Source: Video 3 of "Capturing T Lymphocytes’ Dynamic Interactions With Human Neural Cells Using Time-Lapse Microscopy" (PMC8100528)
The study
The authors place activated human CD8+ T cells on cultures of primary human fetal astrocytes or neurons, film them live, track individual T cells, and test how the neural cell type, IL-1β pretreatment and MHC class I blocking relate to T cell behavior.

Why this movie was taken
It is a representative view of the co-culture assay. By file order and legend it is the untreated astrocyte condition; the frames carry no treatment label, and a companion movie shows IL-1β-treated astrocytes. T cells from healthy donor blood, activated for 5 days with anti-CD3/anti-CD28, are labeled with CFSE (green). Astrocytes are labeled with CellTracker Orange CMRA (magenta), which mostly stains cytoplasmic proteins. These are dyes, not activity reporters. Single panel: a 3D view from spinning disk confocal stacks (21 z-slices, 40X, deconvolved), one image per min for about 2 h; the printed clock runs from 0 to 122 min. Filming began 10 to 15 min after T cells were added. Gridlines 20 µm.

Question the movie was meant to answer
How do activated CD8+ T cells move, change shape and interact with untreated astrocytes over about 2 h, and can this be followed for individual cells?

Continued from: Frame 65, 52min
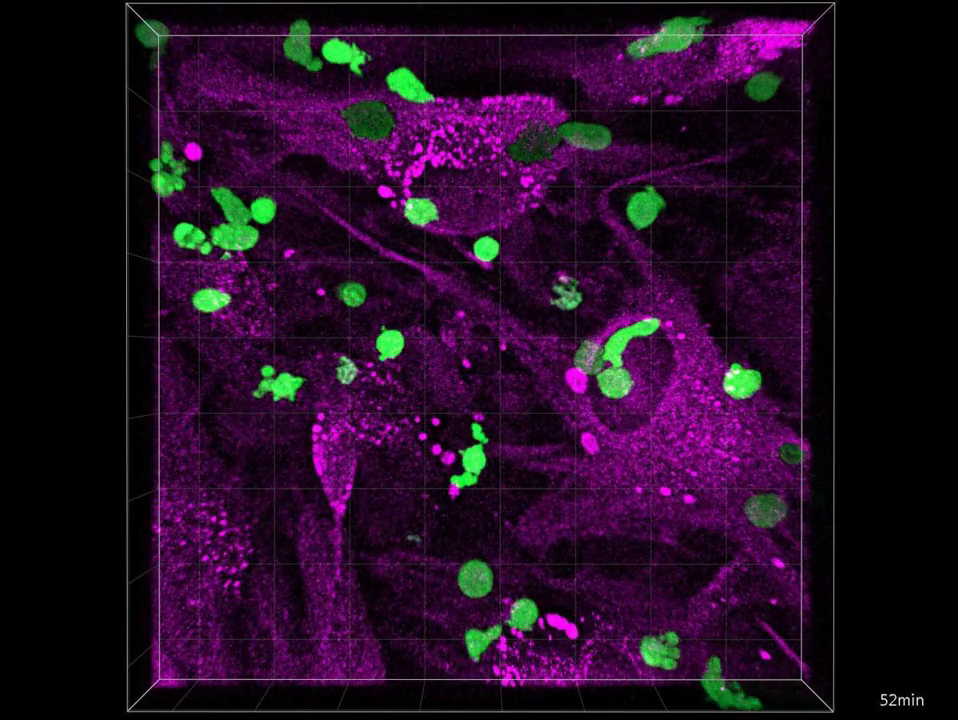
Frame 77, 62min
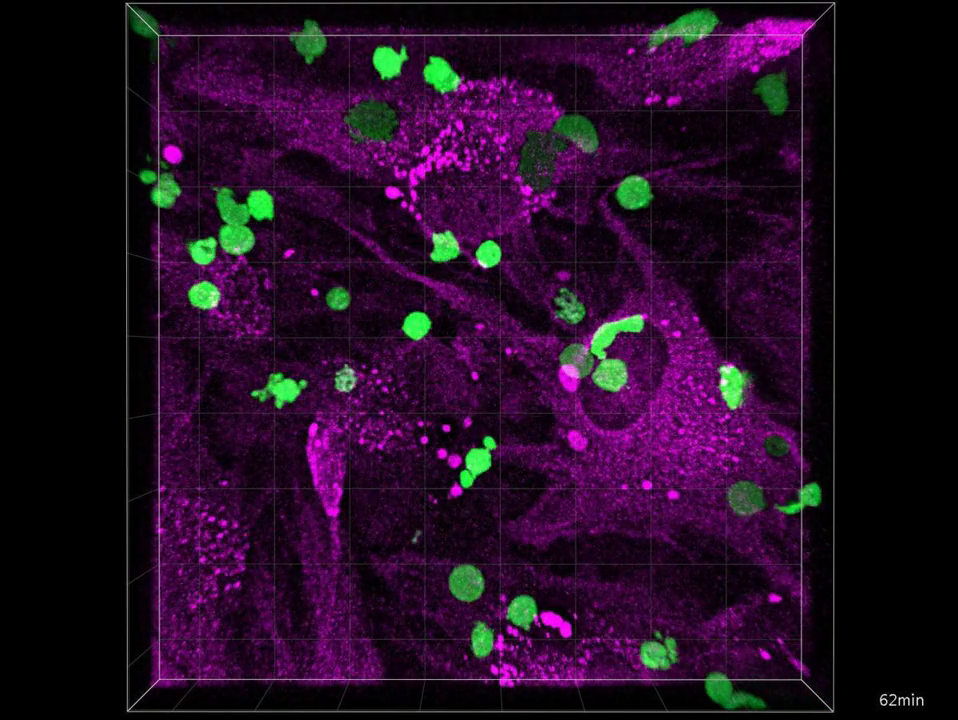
Many T cells are compacting, though a few keep migrating. In the upper-left cluster the members pull in protrusions and become rounder while staying in contact, probably as cortical contraction overtakes protrusion. Two bright T cells travel about 10 µm along the upper astrocyte and compact on the way. The T cell beside that astrocyte's nucleus crawls a similar distance and leaves the granules behind, further weakening uptake there. A smooth sphere below moves about 7 µm, mostly after 60 min, without polarising, so drift or rolling is likelier than crawling.

Under the upper astrocyte, the covered T cell elongates deeper while the outer oval presses against the margin, the two still meeting at a narrow waist. The astrocyte's upper margin slowly bulges out again, regaining about half of the 8 µm it lost by 62 min. This gradual recovery fits the astrocyte re-extending its edge after a retraction.

The T cell with beaded ends keeps its beads for 10 min while its body rounds, which favours blebbing or injury over a brief protrusion; death remains unproven. The trio still holds.

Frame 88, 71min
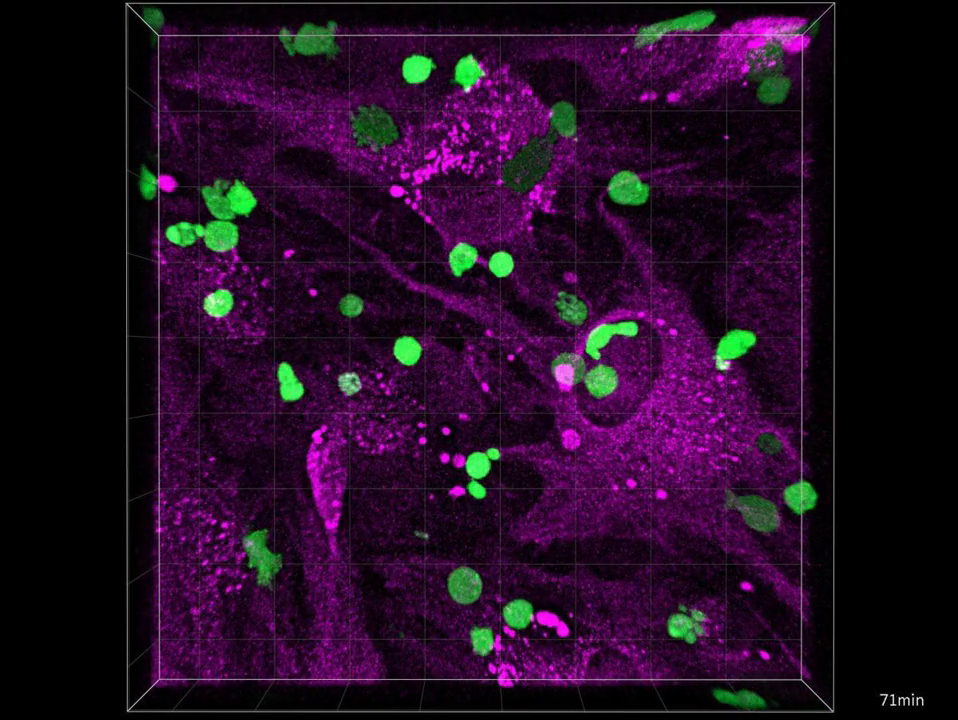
Most T cells hold position while a few repolarise and travel. A ragged T cell gathers in its projections and stretches into a smooth, compact body, while another appears over the lower-left astrocyte by 67 min and crawls about 20 µm off its granules, mostly in the last few minutes. The newcomer probably entered from outside the imaged volume.

Across the sheet, the T cell that had rounded over CMRA spots swings its body about 10 µm away, while its rear stays over a small CMRA patch that moves only about 5 µm. This fits a uropod anchored to astrocyte material. In the same kind of co-culture, "dancing" T cells oscillate around one anchor point (PMC10513376).

In the trio, the dim member now slides over the CMRA body that its brighter neighbour covered earlier, so overlap there still fits stacking.

Beneath the upper astrocyte, the covered body becomes a spindle pointing deeper while the outer oval loses about 30% of its area against the margin. Transfer through one cell's waist is possible, although the covered part does not visibly grow.

The beaded T cell rounds further, and its lower bead now sits apart. Fragmentation makes injury or apoptosis likelier, although a thin tether could be unseen. The upper-left cluster persists, but its CMRA body drifts about 8 µm while clear of CFSE, so it can move without a visible T cell on it. The lone sphere is unchanged.

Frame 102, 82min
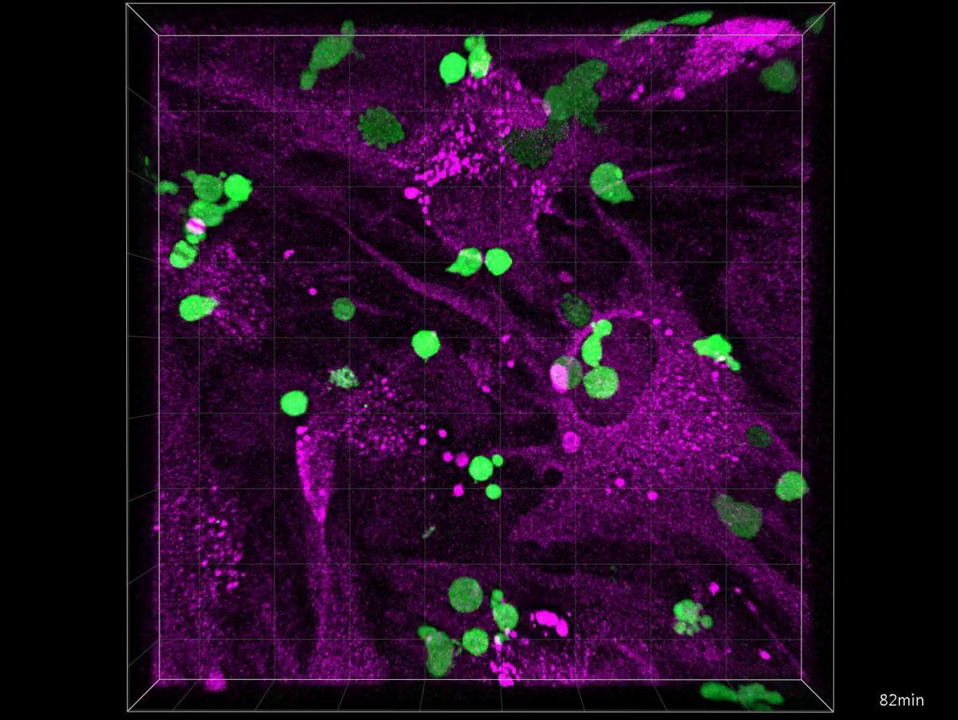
A few T cells break into fast migration while most hold their sites. A dim T cell emerges at the brightly CMRA-filled astrocyte by 78 min, speckled by CMRA as if beneath it, then stretches and covers roughly 40 µm in about 5 min. By 82 min it has broadened against the outer oval at the upper astrocyte's margin, so this entry site may attract or simply trap cells. The oval and covered body already there draw apart until only a thin, continuous neck joins them, so they are most likely one T cell straddling the margin. Its covered part rounds and draws back, so deeper advance is not one-way. The ragged lower-left T cell also pauses, compact, near 76 min, then crawls over 30 µm to the lower group by 82 min.

In the upper-left cluster, the CMRA body moves about 14 µm inward, some 9 µm of it by 80 min while still clear of CFSE, and ends between T cells that overlap it again. Re-contact is visible, but towing by T cells cannot explain the earlier part.

The right-hand T cell turns several times about its small CMRA patch, which stays within about 3 µm, strengthening an anchored rear. The beaded T cell's detached bead rounds and shifts sideways, consistent with fragmentation. The trio persists.

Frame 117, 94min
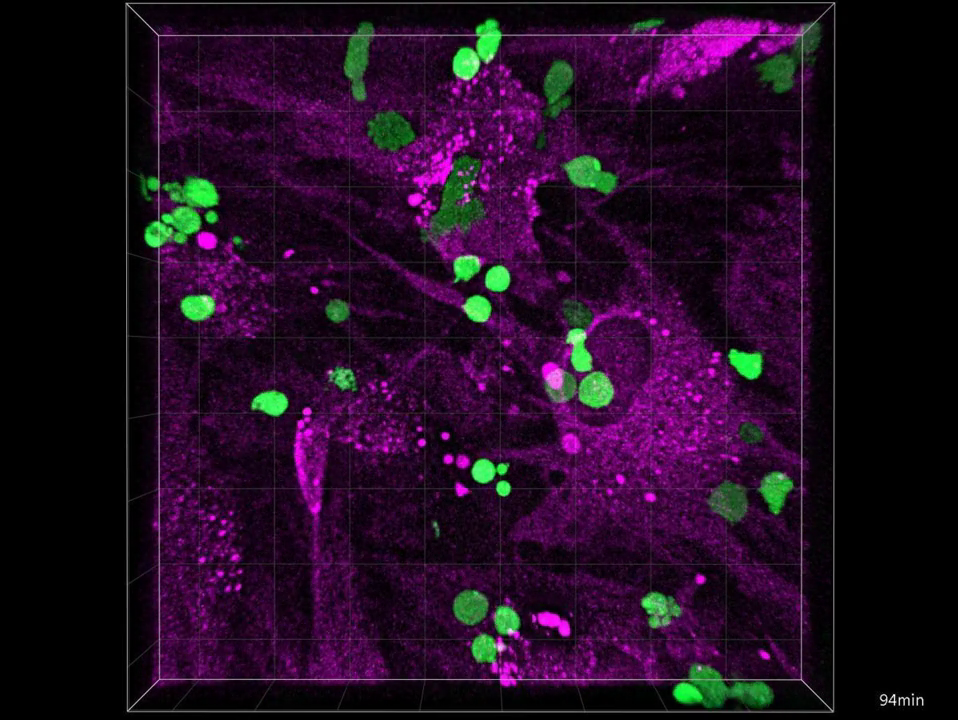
The newly arrived T cell gets well beneath the upper astrocyte within minutes, passing the cell that has straddled this margin for over an hour. At 84–86 min its body spreads over the covered lobe, speckled by astrocyte CMRA, and by 87 min a long body lies some 15 µm farther in, along the nucleus. It swings back to the granules by 91 min, then at 94 min lies stretched along the nuclear region with CMRA granules in front of its dim body. At the margin, the outer oval and its covered lobe are still joined by a waist, but the lobe shrinks to thin remnants by 92 min while the oval roughly doubles in area. The straddling cell is probably backing out, so entry speed differs greatly between cells at one site. The bodies overlap at 84–86 min, so identities are not certain.

In the upper-left cluster, the CMRA body loses its CFSE overlap again, so that re-contact was short-lived. An outer member stretches, then small round CFSE bodies multiply around the group, suggesting blebbing or fragmentation; death is unproven.

The right-hand T cell slides off its CMRA patch by 92 min and leaves the spots on the astrocyte's margin, so they were an anchor or simply underneath, not cargo. A smooth sphere moves about 17 µm to a T cell pair without elongating, while one lower-group cell leaves the field. In the trio, the elongated member comes off the nuclear rim and pinches into a short dumbbell beside its neighbours.

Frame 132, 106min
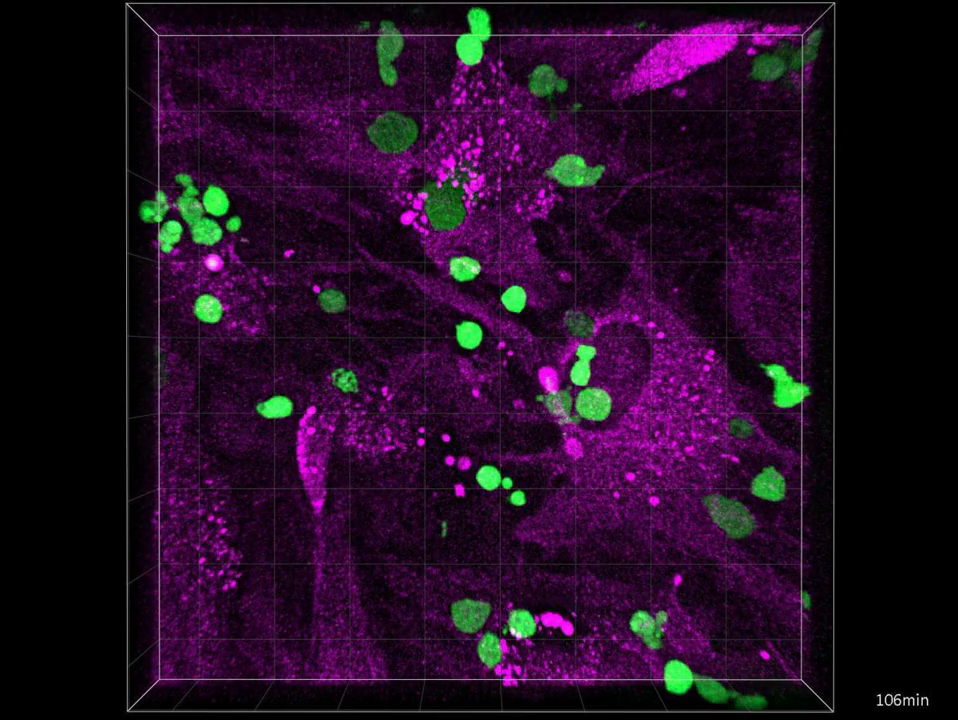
The T cell apparently beneath the upper astrocyte is now searching a confined space rather than passing through. It swings about 90° within a minute of 94 min, compacts, turns into the granules by 100 min, stretches about 20 µm the other way by 103 min, then rounds up among the granules by 106 min. Its repeated reversals fit competing actin-driven fronts in a cell held by surrounding astrocyte. CMRA granules rearrange around it, suggesting that it pushes organelles aside without visibly disrupting the astrocyte.

Free crawling is far more directional: a ragged T cell enters at the upper-left edge by 100 min, covers about 25 µm in 3 min, and has left the imaged volume by 106 min. The right-hand T cell spreads and moves roughly 12 µm.

In the trio, the dim member sends out a short tail, becomes ragged and largely clears its CMRA overlap without leaving the group, again favouring stacking. Near the upper-left cluster, a small CFSE fragment lies over the CMRA body at 106 min although no whole T cell touches it, so this brief overlap is not renewed T cell adhesion. The beaded T cell's fragments drift outward, consistent with irreversible injury, though death remains unproven.

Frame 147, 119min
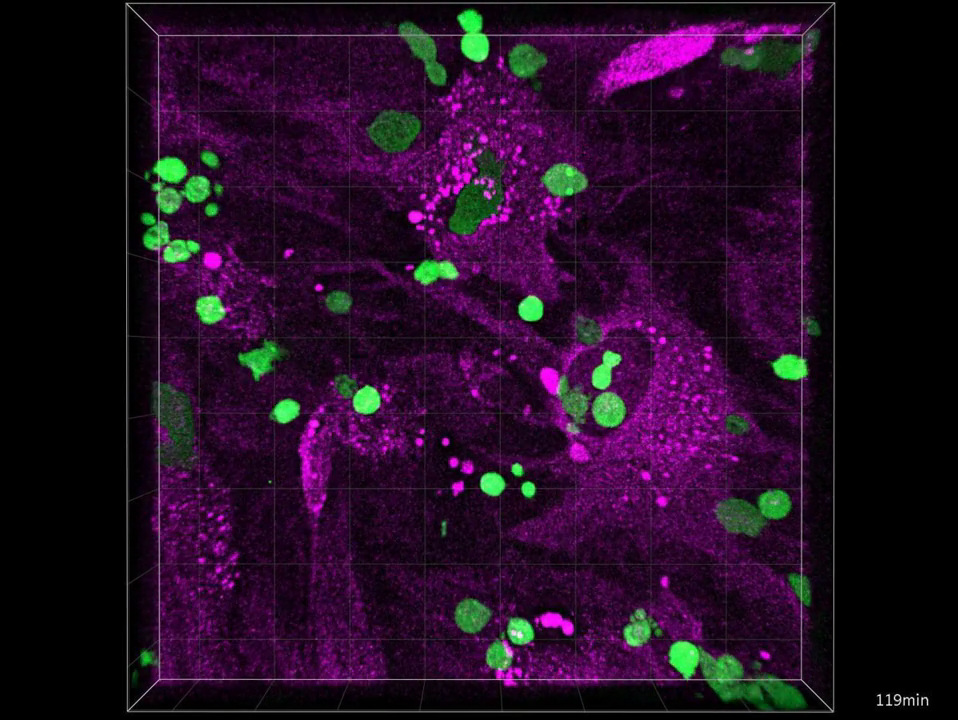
The T cell apparently beneath the upper astrocyte is still probing without leaving. Its dim front extends toward the far granules by 108 min, switches toward the near margin by 110 min, withdraws within a minute, and later repeats this alternation, with another front toward the margin at 116 min and one back among the granules at 119 min. Short-lived actin-driven fronts probably compete while the bulky body stays confined.

Above the sheet, migration is faster. A T cell enters at the left edge by 114 min and crawls about 25 µm in 5 min, while a dim neighbour spreads broadly there, perhaps under the astrocyte. A smooth sphere creeps until 114 min, then covers nearly 20 µm by 117 min and stops against a mottled T cell. It sometimes bears a small point and most neighbours do not follow, so bulk drift is unlikely; my drift-or-rolling reading of rounded cells may be too simple.

The upper-left cluster loosens. Its CMRA body is clear of CFSE apart from a small fragment crossing it at 110 min. A small bead comes off the beaded T cell's body and joins the earlier one by 114 min, then the two part again, so loose fragments move independently. A lower T cell is still ringed by small round bodies, suggesting blebbing. The trio stays together, but its dim member is ragged with small pieces at its edge.

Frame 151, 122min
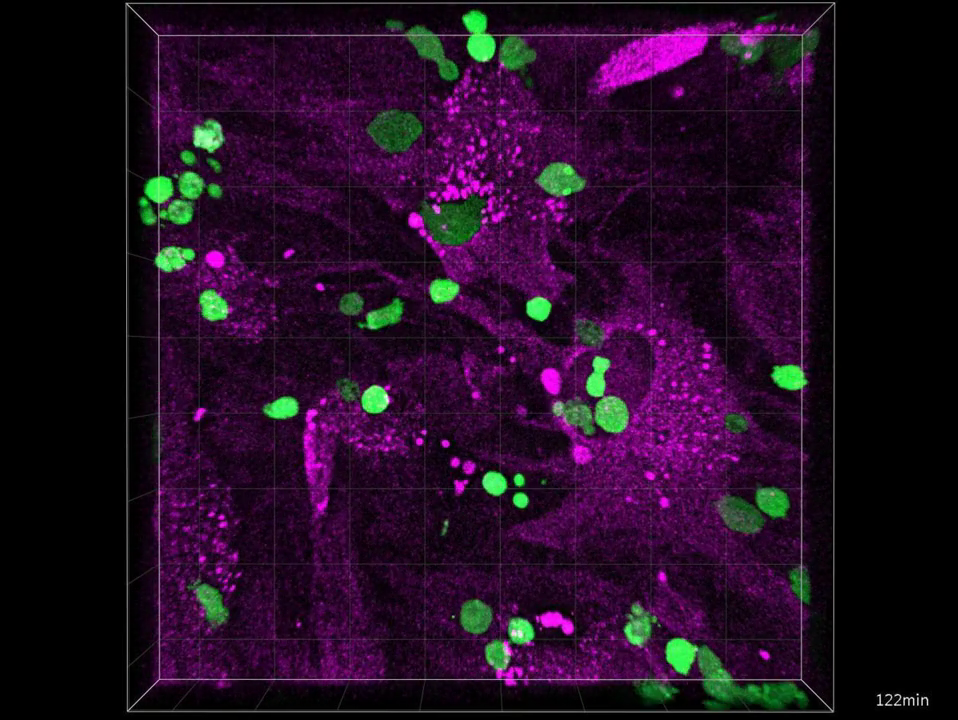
The two-hour film ends with T cells still using very different modes of movement. A ragged T cell on the surface travels about 35 µm in 3 min in a mostly steady direction. It narrows at 121 min, then makes its fastest step, about 20 µm in the last minute, to end beside a dim rounded T cell. Another enters at the lower-left corner and crawls about 20 µm onto the granular astrocyte, as expected when a stable actin-rich front leads.

The T cell apparently beneath the upper astrocyte withdraws its front from the far granules by 120 min, sends a faint lobe between granules toward the margin at 121 min, then retracts it within a minute. Granules now crowd its upper edge, supporting displacement of organelles by a confined, still-searching cell.

The dim, broad T cell at the left leaves view by 121 min. A mottled body appears above the upper-left cluster, probably arriving from outside the imaged volume. The beaded cell's fragments and the trio persist. Astrocytes show no obvious destruction, but these dyes cannot exclude injury.

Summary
Activated CD8+ T cells crawl over astrocytes by changing shape: actin probably drives protrusion, while myosin contracts the rear or rounds the cell. From 0 to about 35 min many T cells were ruffled, lobed or elongated. They repeatedly rounded and repolarised, mostly staying local while a few travelled tens of micrometres. Contacts formed and broke throughout. A cluster gathered by 42 min, had opened by 47 min, then persisted in changing form, while a trio beside an astrocyte nucleus stayed together from early on to the end. Change in T cell outlines between images fell by nearly half by 36–52 min, then levelled off, though some cells still crawled fast (about 40 µm in 5 min before 82 min).

From 16 min, dim T cells appeared to enter beneath the upper astrocyte. One straddled its margin for over an hour, a narrow neck joining its inner and outer parts, then apparently backed out by 92 min. A newcomer arriving at 82 min entered there within about 5 min and probed among granules until 122 min. One T cell beaded from 47 min and had fragmented by about 71 min. Astrocytes moved too: a slender one shifted its body about 45 µm between 12 and 47 min, and the upper one's margin retracted about 8 µm at 52 min, then partly re-extended. No astrocyte was obviously destroyed.

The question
Partly answered. Individual T cells can be followed: the lone sphere, the trio and the straddling cell remain recognisable for long periods, while overlapping, clustered or edge cells become ambiguous. Movement ranges from near arrest (lone sphere) to fast crawling (78–82 and 119–122 min). Shape switches within minutes (4–8 min), and contacts range from brief (28–35 min) to nearly two hours (trio). One T cell turned about a fixed CMRA patch on an astrocyte from about 62 to 91 min, resembling the "dancing" described for such co-cultures (PMC10513376). Apparent sub-astrocyte entry is clearest at 16–22, 76–81 and 84–122 min. Repeated frames blur minute-scale speeds, and the projected view limits depth. The movie cannot show antigen recognition, killing, or effects of IL-1β or MHC class I blocking.

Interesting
1. At one astrocyte margin, a T cell straddled the entrance for over an hour while another passed in minutes and displaced granules (16–122 min). The nucleus may limit entry. The covered parts might also indent the astrocyte, since T cells described as "poking" push pseudopods through the neural cell membrane (PMC10513376). Confidence is moderate for a covered position and for two separate cells, and low for mechanism. Orthogonal z-views with nuclear and membrane labels, plus myosin inhibition, would test these.

2. Round outlines rose from about 7% of T cells to about 30% by 62–72 min, then changed little. The companion IL-1β movie shows a similar trend, so it need not depend on treatment. Arrest signals, loss of adhesion, fading activation or phototoxicity could contribute. Confidence is good for the trend and low for the cause. Vary light dose, compare T cells without astrocytes, and block LFA-1.

3. One T cell shed round fragments while most neighbours stayed intact (47–122 min), and small bodies appeared around others. This could be apoptosis, activation-induced death or injury, and astrocytes might contribute. Confidence is moderate for fragmentation and low for death. Annexin V, a caspase reporter and a viability dye, with and without astrocytes, would distinguish these.

